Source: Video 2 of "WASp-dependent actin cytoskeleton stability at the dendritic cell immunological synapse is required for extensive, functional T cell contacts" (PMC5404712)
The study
The authors compare mouse bone marrow-derived dendritic cells with and without the Wiskott-Aldrich syndrome protein (WASp), an actin regulator, and test its role in forming contacts with T cells.

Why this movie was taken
A supported lipid bilayer carrying anti-MHC II and anti-ICAM-1 antibodies stands in for the T cell, so the contact can be viewed in its plane. The cell, probably WASp knockout (WASKO), expresses actin-mCherry. Colour is a 16-colour intensity scale, not separate markers: dark blue is low and white is highest actin signal. Single panel, 37°C, 100x objective, 240 frames about 7 s apart; clock in min:s. Stated image size is 81 µm2 (probably 81 µm per side).

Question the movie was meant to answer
How is actin arranged where the cell meets the bilayer, and does the arrangement change over time?

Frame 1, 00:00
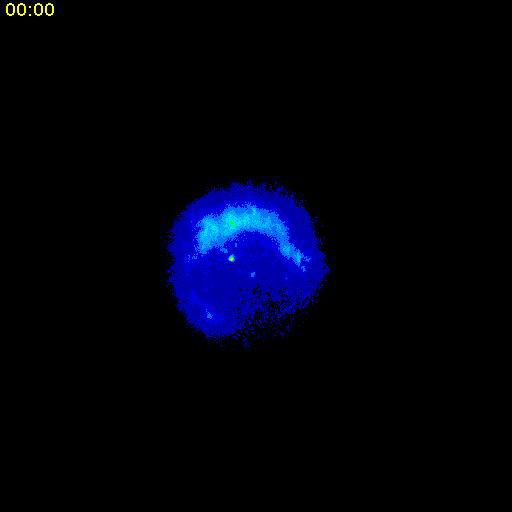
The dendritic cell presents antigen to T cells, and at that contact, the immunological synapse, both partners' actin shapes the membrane and can anchor or move receptors. Here a fluid bilayer replaces the T cell: its antibodies bind MHC II and ICAM-1 on the dendritic cell, so any actin pattern is the dendritic cell's own response to engaging these two molecules. From other work, WASp activates Arp2/3 to nucleate branched actin and is needed for podosomes and many small actin foci, whereas WAVE can still drive sheet-like protrusion. The recording therefore asks what organisation remains, and whether it holds, in a cell that probably lacks WASp.

At the start the cell is already spread, about 25 µm across, and its actin is polarised. A broad, thick arc of actin-mCherry lies several micrometres inside one margin, behind a dimmer, probably thin lamella, while the opposite side is weak and patchy, perhaps thin or poorly attached. Only a few puncta sit outside the arc, one of them bright; these could be actin foci, podosome-like cores or vesicle-associated actin. The arc may be a dense branched network or contractile band, but because the reporter also labels monomeric actin, a ruffle or thicker cytoplasm could contribute. One frame cannot show whether it is advancing, flowing inward or stable.

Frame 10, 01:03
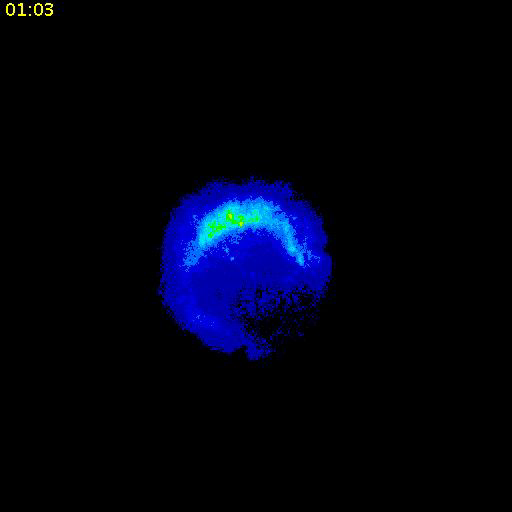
The cell keeps building actin into the arc while its isolated foci fade, so the contact becomes more polarised. The arc gains actin-mCherry steadily, mostly along one half, and its dimmer tip extends further around the cell, while the other limb becomes narrower and less beaded. Net assembly or compaction of filaments would explain this, although local thickening could too. The arc holds its place, shifting outward by perhaps 1 µm; this weakens the idea of a ruffle or band sweeping inward, though filaments could still flow through it as they turn over.

The bright punctum stays put for about half a minute, then dims almost to background by 00:56. Fading in place suggests a disassembling actin focus more than a transported vesicle, although it may have left the focal plane.

Meanwhile the lamella spreads up to about 2 µm on the flank and a small protrusion grows at the opposite end. The neighbouring patchy zone empties further, probably by thinning or lifting off the bilayer.

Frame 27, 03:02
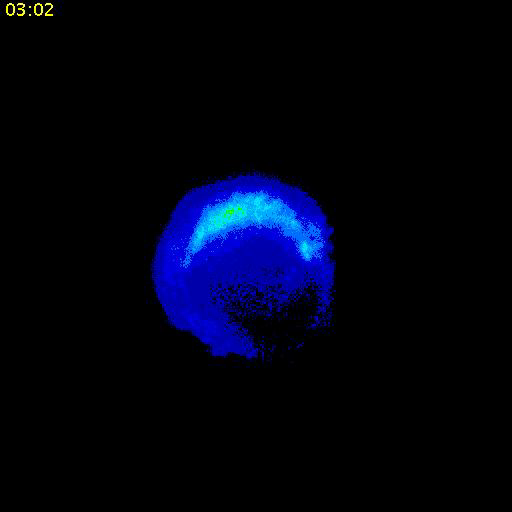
The dendritic cell stops building up the arc's brightest stretch and redistributes actin along the arc, while the arc itself persists. That stretch peaks by about 01:31 and then dims, so its gain was transient, yet the arc's overall extent and mean actin-mCherry barely change. General bleaching would not give this pattern: from about 02:06 the arc's far end gathers a dense, compact actin patch that is still there at 03:02. Local assembly, or filaments flowing or contracting toward that end, would fit.

The arc and the lamella ahead of it creep outward together by roughly 1 to 1.5 µm, and the margin becomes smoother. This suggests steady protrusion coupled to the arc, probably through WAVE-driven Arp2/3 activity if WASp is missing. On the opposite side, the actin-poor zone reaches further toward the cell centre, consistent with thinning or lifting.

Isolated foci remain few but hold their places. The punctum inside the arc stays faintly visible at its original site until about 02:06, and another near the actin-poor zone keeps one position from about 01:31 to 02:55 before dimming. Fixed sites lasting a minute or more fit anchored actin foci better than transported vesicles.

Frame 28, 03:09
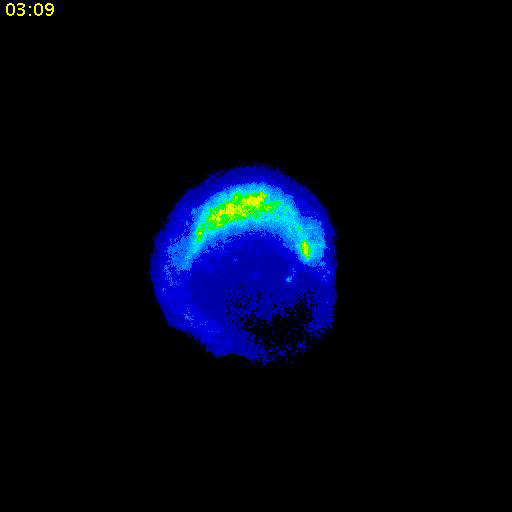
Between these two consecutive frames the dendritic cell probably keeps the same actin organisation, and the apparent surge is hard to read as assembly. In 7 s the actin-mCherry signal rises by roughly 1.4-fold in the arc, and also in its end patch, the lamella and much of the actin-poor zone, while the arc's inner border and the patch stay in place. A burst of polymerisation or contraction would be expected to redistribute actin locally, so a refocus or illumination change is more likely. The gain is somewhat larger in the lamella ahead of the arc than on the opposite flank, so a slight focus tilt or some real protrusion is possible. The arc's wider outline and the 1–2 µm gain at the leading margin may otherwise be dim, thin lamella becoming detectable.

The small focus between the end patch and the actin-poor zone stands out again at the site where it had just dimmed, so it was most likely revealed rather than newly assembled.

This makes the thinning or lifting I inferred on the opposite side less certain, since faint actin there can drop in and out of detection. The persistent polarised arc remains the secure finding.

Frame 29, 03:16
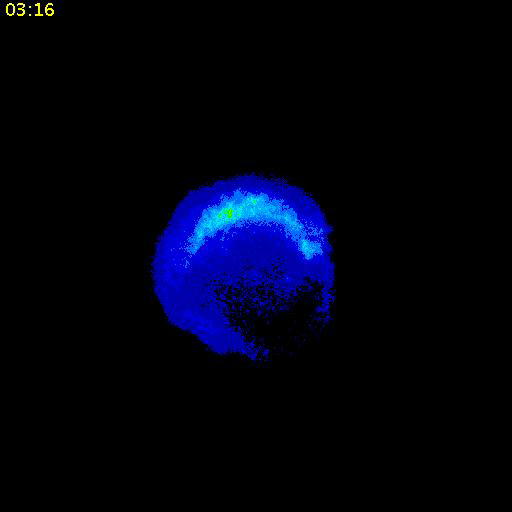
The dendritic cell shows no convincing change in actin organisation here; the surge at 03:09 reverses within 7 s. Actin-mCherry falls together in the arc, its end patch, the lamella and the actin-poor zone, while the arc's inner border and the patch keep their positions. Real disassembly on this scale would need filaments to be lost almost simultaneously across structures that probably turn over at different rates, so a brief focus or illumination change remains the better explanation for both the rise and the fall. A brief change in how closely the cell is pressed to the bilayer is possible but less likely.

The leading margin also appears to draw back by about 2 µm, cancelling the earlier gain, so that gain was probably thin lamella becoming detectable rather than protrusion. The small focus beside the end patch is now barely detectable at the same site, so its fading cannot be taken as disassembly. The polarised arc and its end patch persist despite the fluctuation.

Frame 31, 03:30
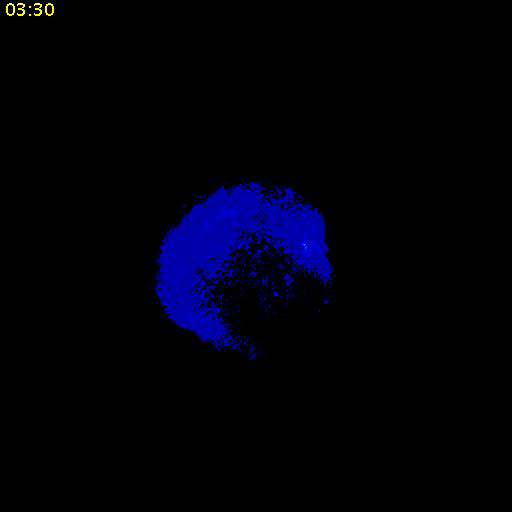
The dendritic cell holds its actin pattern to 03:23, then within 7 s actin-mCherry signal falls across the whole cell, probably by about two-thirds, and the arc can hardly be told from the lamella. Disassembling a thick arc roughly 20 µm long that fast would be extreme, since actin networks in other cells usually turn over in tens of seconds or more. The lamella, the cell interior and the actin-poor zone dim with it, and because the intensity scale is coarse, an arc still brighter than the lamella could look the same. A brief loss of illumination or focus is therefore more likely. The crest loses more than the end patch and the flanks, so a shift or tilt of the focal plane may contribute.

The compact spot left at the end patch, and the small islands in the actin-poor zone, are probably the brightest remnants of structures already there; one island lies where the focus beside the end patch stood at 03:09. They are not evidence of new or sharper foci. Collapse of the arc remains possible. The leading margin's apparent 1–2 µm withdrawal may be thin lamella falling below detection. Whether the arc returns will help separate these readings.

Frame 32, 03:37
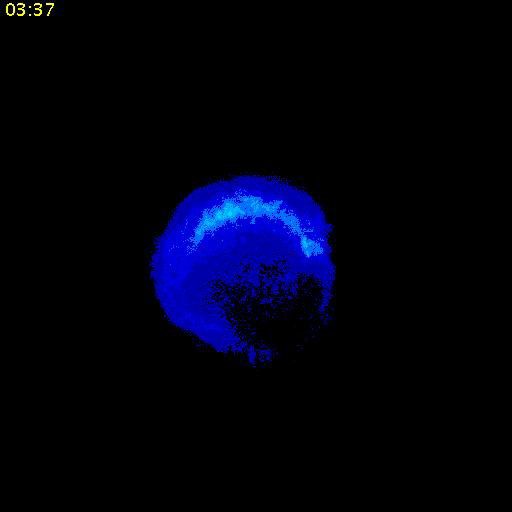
The dendritic cell most likely kept its actin arc throughout, because the arc and its end patch are back within 7 s at their earlier positions, though about a fifth dimmer than at 03:23. Rebuilding so long a curved band in the same place would require near-total disassembly and then matching reassembly within about 14 s, so I now consider the collapse I left open at 03:30 unlikely.

A brief loss of focus or illumination fits better. The arc, lamella, cell interior and actin-poor zone all regain signal together, and the compact spot at the arc's end is again just the core of the same broader patch. The dip therefore gives no evidence that foci and arc lie at different heights. A momentary change in cell-bilayer spacing is also possible.

The leading margin regains 1–2 µm all along the lamella, again probably thin lamella becoming detectable, not protrusion. Polarity persists, but how much of the arc lies in the synaptic plane remains unresolved.

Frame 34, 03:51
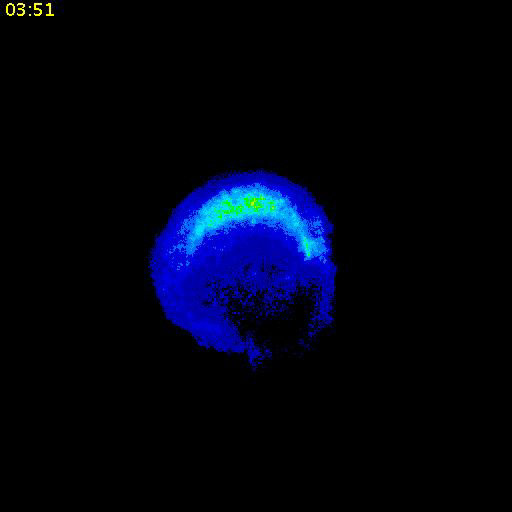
The dendritic cell keeps its polarised actin arc in place. The arc is almost unchanged to 03:44, then its actin-mCherry signal jumps within 7 s, by about half at the crest and also at the compact end patch, but hardly at all along the flank beyond the arc's other limb. The arc widens by 1–1.5 µm on both sides without shifting along the cell, and the actin-poor zone also gains a little signal. A change this abrupt is more likely focus or illumination than a burst of polymerisation. Because the gain is uneven, a tilt or refocus favouring the arc side fits better than uniform brightening, and some local assembly cannot be excluded. The gain of less than 1 µm at the leading margin may likewise be thin lamella becoming detectable.

The end patch now appears continuous with the arc, with a narrow dense streak at its inner edge, so the two are probably parts of one actin network.

Two faint puncta appear near the actin-poor zone. The one nearer the end patch lies at the site of the earlier focus, so that focus probably persisted through the fluctuations of the last minute.

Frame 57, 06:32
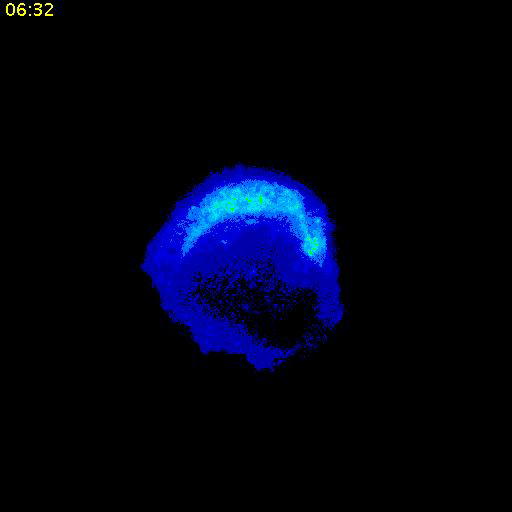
The dendritic cell keeps its arc but slowly shifts actin along it while spreading around its actin-poor side. Actin-mCherry declines modestly at the crest as the compact end patch enlarges and brightens, and the stretch between them thickens, most of all at the arc's shoulder. These opposite trends over more than two minutes are hard to explain by bleaching or a uniform focus change, so they support the redistribution I proposed at 03:02, by local assembly, flow or contraction toward that end.

Thin lamella advances about 1.5–2 µm along the flank below the end patch and fills in along the opposite margin, nearly enclosing the actin-poor zone; a pointed corner also grows on the other flank. The arc and the margin ahead of it creep outward by roughly 1 µm. Broad protrusion without many foci would fit WAVE-driven Arp2/3 activity, but does not identify the genotype.

A few foci inside the arc persist or recur at nearly fixed sites, one of them for about two minutes. The 03:51 brightening has not reversed, so unlike the 03:09 surge it was a lasting change, either of focus or, in part, of the arc's own actin.

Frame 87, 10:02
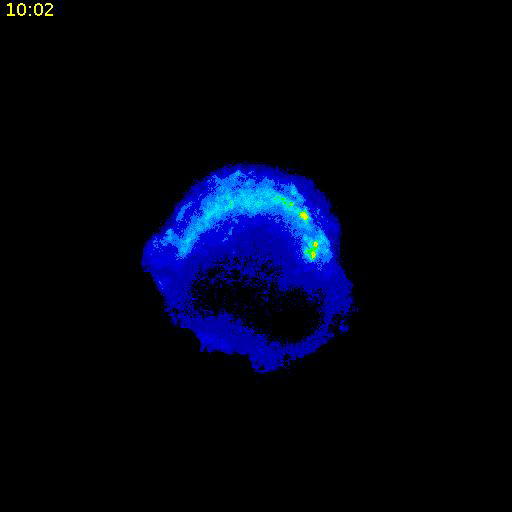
The dendritic cell keeps the arc but concentrates its actin into separate dense sites along one limb. A patch at the arc's shoulder is present by 07:07 and thins to a streak by 09:27. A second focus, lower on the limb, is clear by 08:17 and strengthens at a nearly fixed site, while the end patch brightens and later resolves into two cores. Because these sites wax and wane out of step with little sliding, local assembly and disassembly fit better than the flow along the arc I suggested at 03:02 and 06:32, although local contraction could also compact filaments. If WASp is missing, other nucleators such as N-WASP, WAVE or formins might build them.

Meanwhile the arc's outer border becomes ragged: patches extend from the crest into the lamella, and others appear near the former pointed corner. These could be new assembly or ruffles. Thin lamella advances about 2 µm on the flank below the end patch, and its rim now encloses the actin-poor zone almost completely.

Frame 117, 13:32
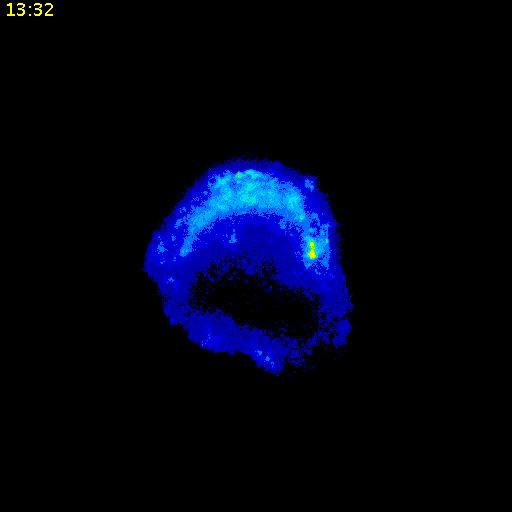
The dendritic cell broadens the arc's crest toward the leading margin while its dense sites keep turning over independently. The ragged patches ahead of the crest fill into a wide band, but the arc's inner border barely moves. This fits new filaments assembling on the outer side better than the whole band advancing, although a ruffle folding back could contribute. A small focus at that outer edge holds one site from about 10:30, strengthens until about 13:10 and then dims by 13:32.

The lower-limb focus fades in place over several minutes, while the end patch's two cores strengthen until about 13:10, draw together into a narrow streak and then dim. These opposite trends strengthen the case for local assembly and disassembly, with compaction possible at the end patch.

Small puncta now appear on the opposite margin, and a short streak persists inside the arc, so foci are not confined to the arc. The rim I described at 10:02 as nearly closed becomes patchy beside the actin-poor zone, probably because that lamella thins, lifts or retracts.

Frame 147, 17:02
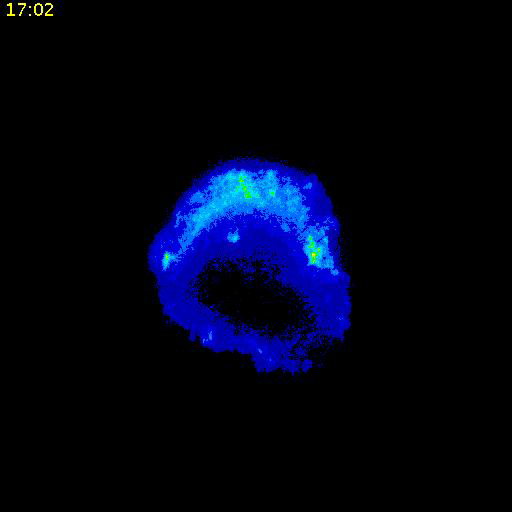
The dendritic cell keeps its broad arc but builds actin at several separate sites within and around it. Beyond the tip of the limb opposite the end patch, faint marginal actin condenses from about 14:42 into a bright focus by 17:02, and as it brightens it slides about 1 µm inward from the margin. Slow retrograde flow or contraction would carry it, so this focus is not simply assembling at a fixed site. By contrast, the short streak inside the arc becomes a compact focus at almost the same place. Meanwhile, the end patch spreads from a narrow streak into several cores with a spur toward the margin, which weakens continued compaction there. Local, unsynchronised gains fit assembly at persistent adhesion or nucleation sites, perhaps through N-WASP or formins if WASp is missing. Podosome-like structures remain possible, but actin alone cannot identify them.

The focus at the crest's outer edge recovers from its dip at 13:32 at the same site and stays bright from about 14:07 to 15:17. It then gives way to a streak running inward across the crest, which could reflect inward flow, new assembly or a membrane fold. Thin lamella partly refills the patchy rim, so its earlier loss was reversible, while the actin-poor zone persists.

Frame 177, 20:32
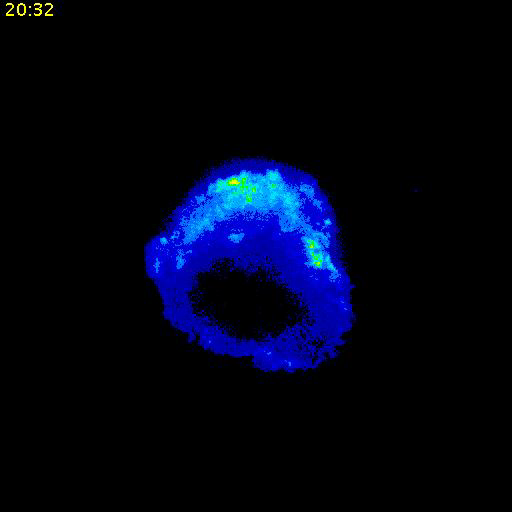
The dendritic cell keeps its polarised arc but remodels the limb opposite the end patch. The focus beyond that limb's tip dims by 17:37 and continues inward by about another 2 µm, while the adjacent margin bulges outward by just under 1 µm and faint new patches form beyond it. Its drift, steady since about 14:42 at roughly 0.6 µm per minute, fits slow retrograde flow or contraction behind local protrusion, so fixed-site turnover does not explain every focus. The limb itself thins and breaks into patches.

At the crest, the inward streak fades and a compact site brightens at the outer edge by 20:32, with new assembly or a fold the likeliest explanations. The crest and end patch both dip at 19:22 and recover by 19:57, so that shared change is probably focus or illumination. The focus inside the arc persists, suggesting a stable anchored or continually renewed site.

Along the opposite side, the rim becomes more continuous, giving the actin-poor zone a clearer oval outline. Lifted membrane or exclusion by the nucleus could explain it.

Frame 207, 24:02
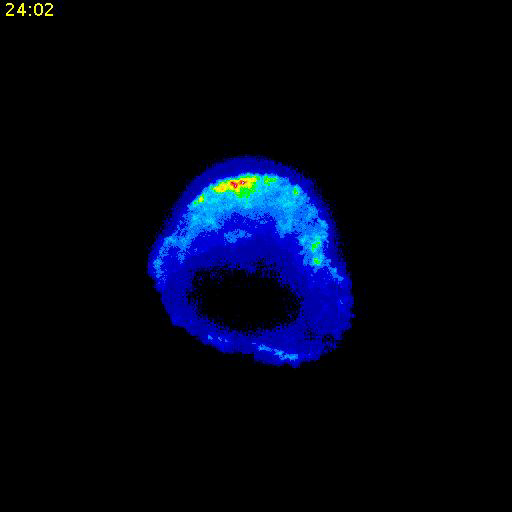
The dendritic cell concentrates actin along the outer edge of its arc's crest, turning scattered foci into a nearly continuous dense band. The single compact site at 20:32 is joined by neighbours by 21:42, and these strengthen and merge through 24:02. The end patch fluctuates without a matching rise, so a general focus or illumination change explains this poorly. Local assembly is likely, or filaments flowing back from the lamella and compacting where they meet the arc.

The arc also becomes more continuous: ragged patches on the end-patch limb fuse, while on the other limb the marginal bulge flattens and its patches join into a curved strip. The focus inside the arc spreads and weakens, so calling it a stable site was too strong.

On the opposite side, actin gathers into short streaks near the margin from about 22:17, as that margin draws in by roughly 1 µm. Local contraction or edge folding would fit. The actin-poor zone flattens but persists, keeping the contact polarised.

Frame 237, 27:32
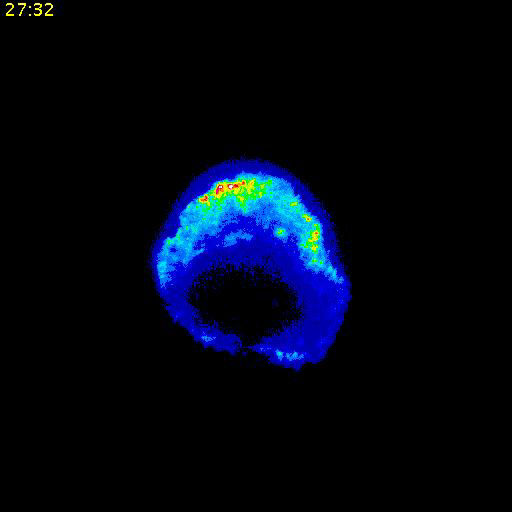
The dendritic cell keeps packing actin into its arc while the opposite rim gives way. Along the end-patch limb, the patch grows into a chain of dense cores that extends up the outer edge toward the crest. The crest band also strengthens, spreading toward the other limb, which becomes thicker and more continuous. The lamella and actin-poor zone show no matching gain, so local assembly or compaction fits better than an illumination change, although a focus shift could contribute.

At the arc's inner border, a patch condenses from about 25:47 into a distinct focus by 26:57 and stays nearly in place, another sign of local nucleation.

Ahead of the crest, the lamella narrows by roughly 1 µm, which may be slight retraction or thin membrane becoming undetectable. On the opposite side, the rim thins from about 25:47 and opens beside the actin-poor zone by 26:57, leaving short marginal patches on either side; local lifting or retraction is likely. The cell's polarity thus outlasts the turnover of individual foci.

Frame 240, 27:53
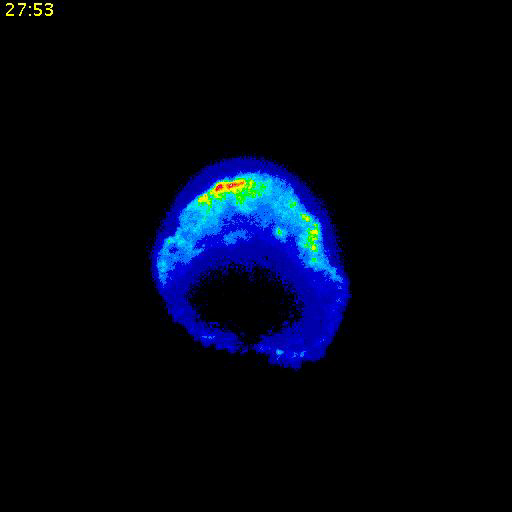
The dendritic cell holds its polarised actin pattern through these last 21 s. The densest sites along the crest and the end-patch chain lose some actin-mCherry and look smoother, as do the small patches on the opposite margin, but all stay in place. Because these separate sites soften together while the dim lamella ahead of the crest widens by less than 1 µm, slight defocus is likelier than coordinated disassembly, although some filament loss is possible. The lamella regains only a small part of the width it lost by 27:32, so slight retraction there remains plausible. The focus at the arc's inner border persists.

Over 28 min, this cell keeps one broad actin arc while individual dense sites form, fade and sometimes move over minutes. Engaging MHC II and ICAM-1 is therefore compatible with lasting polarity without a uniform field of foci. If the cell lacks WASp, other nucleators must sustain the arc, but the movie alone cannot identify them, the genotype or how much of the arc lies in the contact plane.

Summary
The dendritic cell meets antibodies to MHC II and ICAM-1 on a fluid bilayer and organises its cortical actin in response. It is already spread, about 25 µm across, and polarised at 00:00, with a broad arc behind a dim, probably thin lamella. By 06:32, actin-mCherry gathers at the arc's shoulder and one end while lamella spreads around the actin-poor side. Abrupt changes at 03:09–03:51 are probably mostly focus or illumination effects. From 07:07 to 17:02, dense sites form and fade out of step within the arc, fitting local assembly and disassembly. One focus instead slides inward about 3.5 µm between 14:42 and 20:32, roughly 0.6 µm per minute, fitting slow flow or contraction. From 20:32 to 27:32, actin concentrates along the crest's outer edge and in a chain from the former end patch. By 27:53, the leading margin lies about 4 µm, and the arc's outer border about 5 µm, beyond their starting positions, most of this gained by 13:32; the cell has spread rather than clearly migrated. In a WASp-null cell, N-WASP, WAVE or formins would probably build this actin.

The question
Partly answered. Actin is arranged as one lasting asymmetric arc with few isolated foci and an actin-poor zone on the opposite side (00:00, 06:32, 17:02, 27:53). The arrangement changes over minutes: the arc advances and broadens, dense sites turn over, and a compact outer band appears late (compare 17:02 with 27:53). The overall polarity never reverses. The near-disappearance of the arc at 03:30 is mostly a cell-wide dimming that reverses by 03:37, so the movie does not show how much of the arc lies in the contact plane. In the companion 28 min bilayer recording, probably the wild-type cell, many dense foci cover most of the contact throughout, without a comparable arc or large actin-poor zone. Other work also finds multifocal actin, and WASp in foci, at the dendritic cell synapse (PMC8366227). With one cell of each kind, genotype inferred and display ranges possibly different, this suggests but cannot establish what WASp contributes.

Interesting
1. The actin-poor zone begins open to the margin and becomes a rimmed oval by 17:02, eventually about 17 by 12 µm, as its centre shifts about 5 µm from one flank toward the middle of the cell; its rim opens again by 26:57. The cell may lift its centre off the bilayer, or the nucleus may exclude actin, although the zone looks large for a nucleus alone. The change is clear, its cause uncertain. Interference reflection microscopy with nuclear and membrane dyes would test it.

2. The arc's bright area nearly doubles between 20:32 and 27:32 despite likely bleaching, most strongly at the border with the lamella. Filaments flowing inward may compact there, or new ones assemble. I am fairly confident of local enrichment, not mechanism. Actin speckle tracking, photobleaching recovery, and Arp2/3, formin or myosin II inhibition would help separate these.

3. Several foci hold nearly fixed sites for minutes, whereas one slides inward even while it brightens (14:42–20:32). Some may be anchored to adhesions and others carried by flow. Confidence is moderate, given focus changes. Co-imaging vinculin, Arp2/3 and the bilayer antibodies by TIRF would test this.

